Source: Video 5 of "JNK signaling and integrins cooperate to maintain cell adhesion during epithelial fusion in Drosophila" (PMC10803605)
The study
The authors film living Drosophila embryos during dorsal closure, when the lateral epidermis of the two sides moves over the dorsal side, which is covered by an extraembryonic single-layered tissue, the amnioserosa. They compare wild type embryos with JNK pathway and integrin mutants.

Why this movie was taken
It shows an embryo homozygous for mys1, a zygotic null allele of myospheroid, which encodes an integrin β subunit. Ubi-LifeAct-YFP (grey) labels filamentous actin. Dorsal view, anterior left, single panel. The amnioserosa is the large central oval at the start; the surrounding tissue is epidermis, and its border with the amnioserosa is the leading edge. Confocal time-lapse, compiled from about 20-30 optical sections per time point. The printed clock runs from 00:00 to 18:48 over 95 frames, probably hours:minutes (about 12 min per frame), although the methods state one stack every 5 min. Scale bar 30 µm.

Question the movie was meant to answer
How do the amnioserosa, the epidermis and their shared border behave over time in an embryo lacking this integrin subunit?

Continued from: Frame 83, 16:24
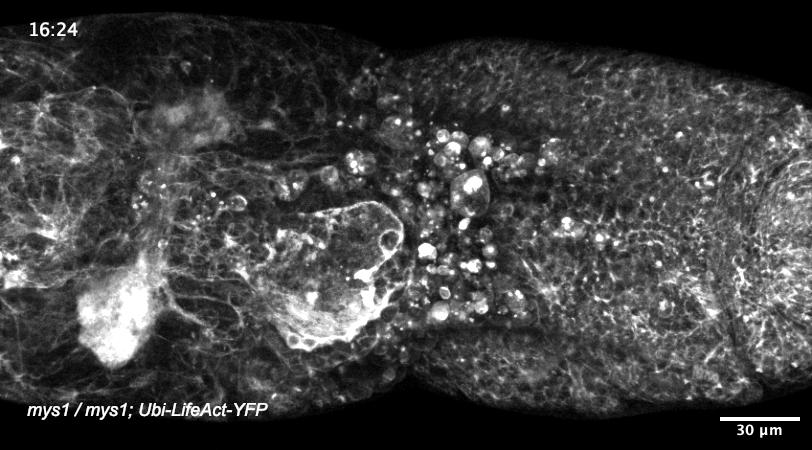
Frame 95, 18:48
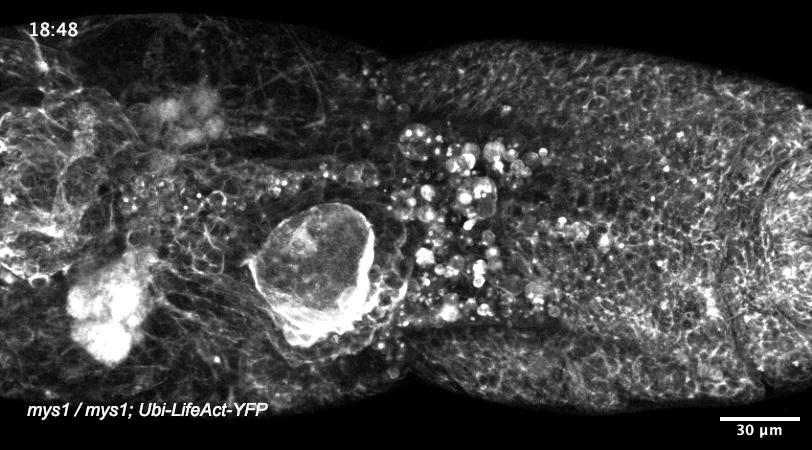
The probable gut epithelium pulls its F-actin border into a smooth, rounded outline. The small ring inside the posterior rim flattens by 16:48 and is no longer distinct by 17:12, while the clumps at the indentation merge into one thick belt by 17:36. The pointed anterior corner then moves about 6 µm inward, leaving an outline roughly 45 by 55 µm.

The posterior rim retreats about 12 µm, but the outer tissue contour barely moves, exposing a band of cells between them. This makes my pressure-stretch explanation less likely here: the belt probably contracts and rounds the boundary, like a purse string. The intervening cell layer favours the apical edge of a lumen, perhaps midgut around yolk, although a healing hole would look similar.

The large vesicle and many loose bodies persist, so clearance is incomplete. The epidermis never recloses: without zygotic Mys, the flanks could converge at a near-normal pace, but the anterior canthus never zipped inward and the border did not hold, whereas F-actin remodelling continued long afterwards.

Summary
Dorsal closure needs amnioserosa contraction, a leading-edge actin cable, zipping at both canthi and adhesion that carries force between the tissues. From 00:00 to 01:36 the flanks narrowed the gap from about 120 to 51 µm at 0.75 µm/min and the cable strengthened. Zipping was already incomplete: the gap shortened only from about 207 to 178 µm, almost all at the posterior canthus. From 02:00 to 02:24 the border failed at the anterior canthus and adjacent flank, while the amnioserosa was still contracting. Detachment spread to both flanks by 03:12, the anterior epidermis retreated, and the amnioserosa held only near the posterior canthus by 04:12. It then broke up, replaced by vesicle-filled bodies, probably dying cells and perhaps hemocytes. The cable outlasted the detachment but broke into F-actin foci from 05:00 to 06:00. Meanwhile epidermal puncta, probably hair or denticle precursors, formed, lengthened and mostly faded on a wild type schedule. Internal organs later filled the unsealed opening: probable gut, which remodelled its F-actin into a rounded, belt-like border by 18:48, and a paired, increasingly F-actin-rich structure, probably brain neuropil. The dorsal side never closed.

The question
The movie answers the descriptive question clearly for this embryo. The flanks converge almost as in the paper's wild type film, which prints the same clock (about 0.75 against 0.85 µm/min), but that film zips from both ends and closes by about 02:00, whereas here the anterior canthus never advances. The border then separates at several sites (02:24, 03:12), the epidermis retreats (03:48) and the amnioserosa disintegrates (04:36-06:00). Two other mys1 embryos filmed for the paper also open, so the failure to hold is not a single accident. The border breaks before the amnioserosa breaks up or the cable fragments, so weak adhesion under load is a likely primary defect, with poor anterior zipping an earlier sign.

The cause is answered only partly. LifeAct cannot distinguish failed cell-cell adhesion, lost matrix anchorage or tearing within peripheral amnioserosa cells, and maternal integrin probably masks earlier roles. Absolute rates depend on the uncertain clock; the ratio to wild type assumes only that both clocks run alike.

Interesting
First, narrowing and zipping come apart: as the gap narrows by about 40 µm it loses about 50 µm of length in the wild type film but only about 12 µm here (00:48-01:36). In wild type the anterior canthus normally zips faster than the posterior one (PMC7642946). Integrin may be needed to bring or hold the anterior margins together, or a head involution defect may block them. I am confident of the difference in these two films. Test: count protrusions at each canthus, and restore Mys in epidermis or amnioserosa separately.

Second, the cable persists beside detached amnioserosa, then gathers into star-like foci (05:00-06:00). It may not need the amnioserosa for short-term maintenance, but may need balanced tension for continuity. The sequence is clear, the cause uncertain. Test: image myosin II and E-cadherin, and detach the wild type amnioserosa by laser.

Third, vesicle-filled bodies replace the amnioserosa within about an hour of its losing both flanks (04:12 onward). Detachment may trigger death, with poor clearance by integrin-deficient hemocytes; I am moderately confident of death, less so of the bodies' identity. Test: caspase and hemocyte reporters, and p35 expression in the amnioserosa.

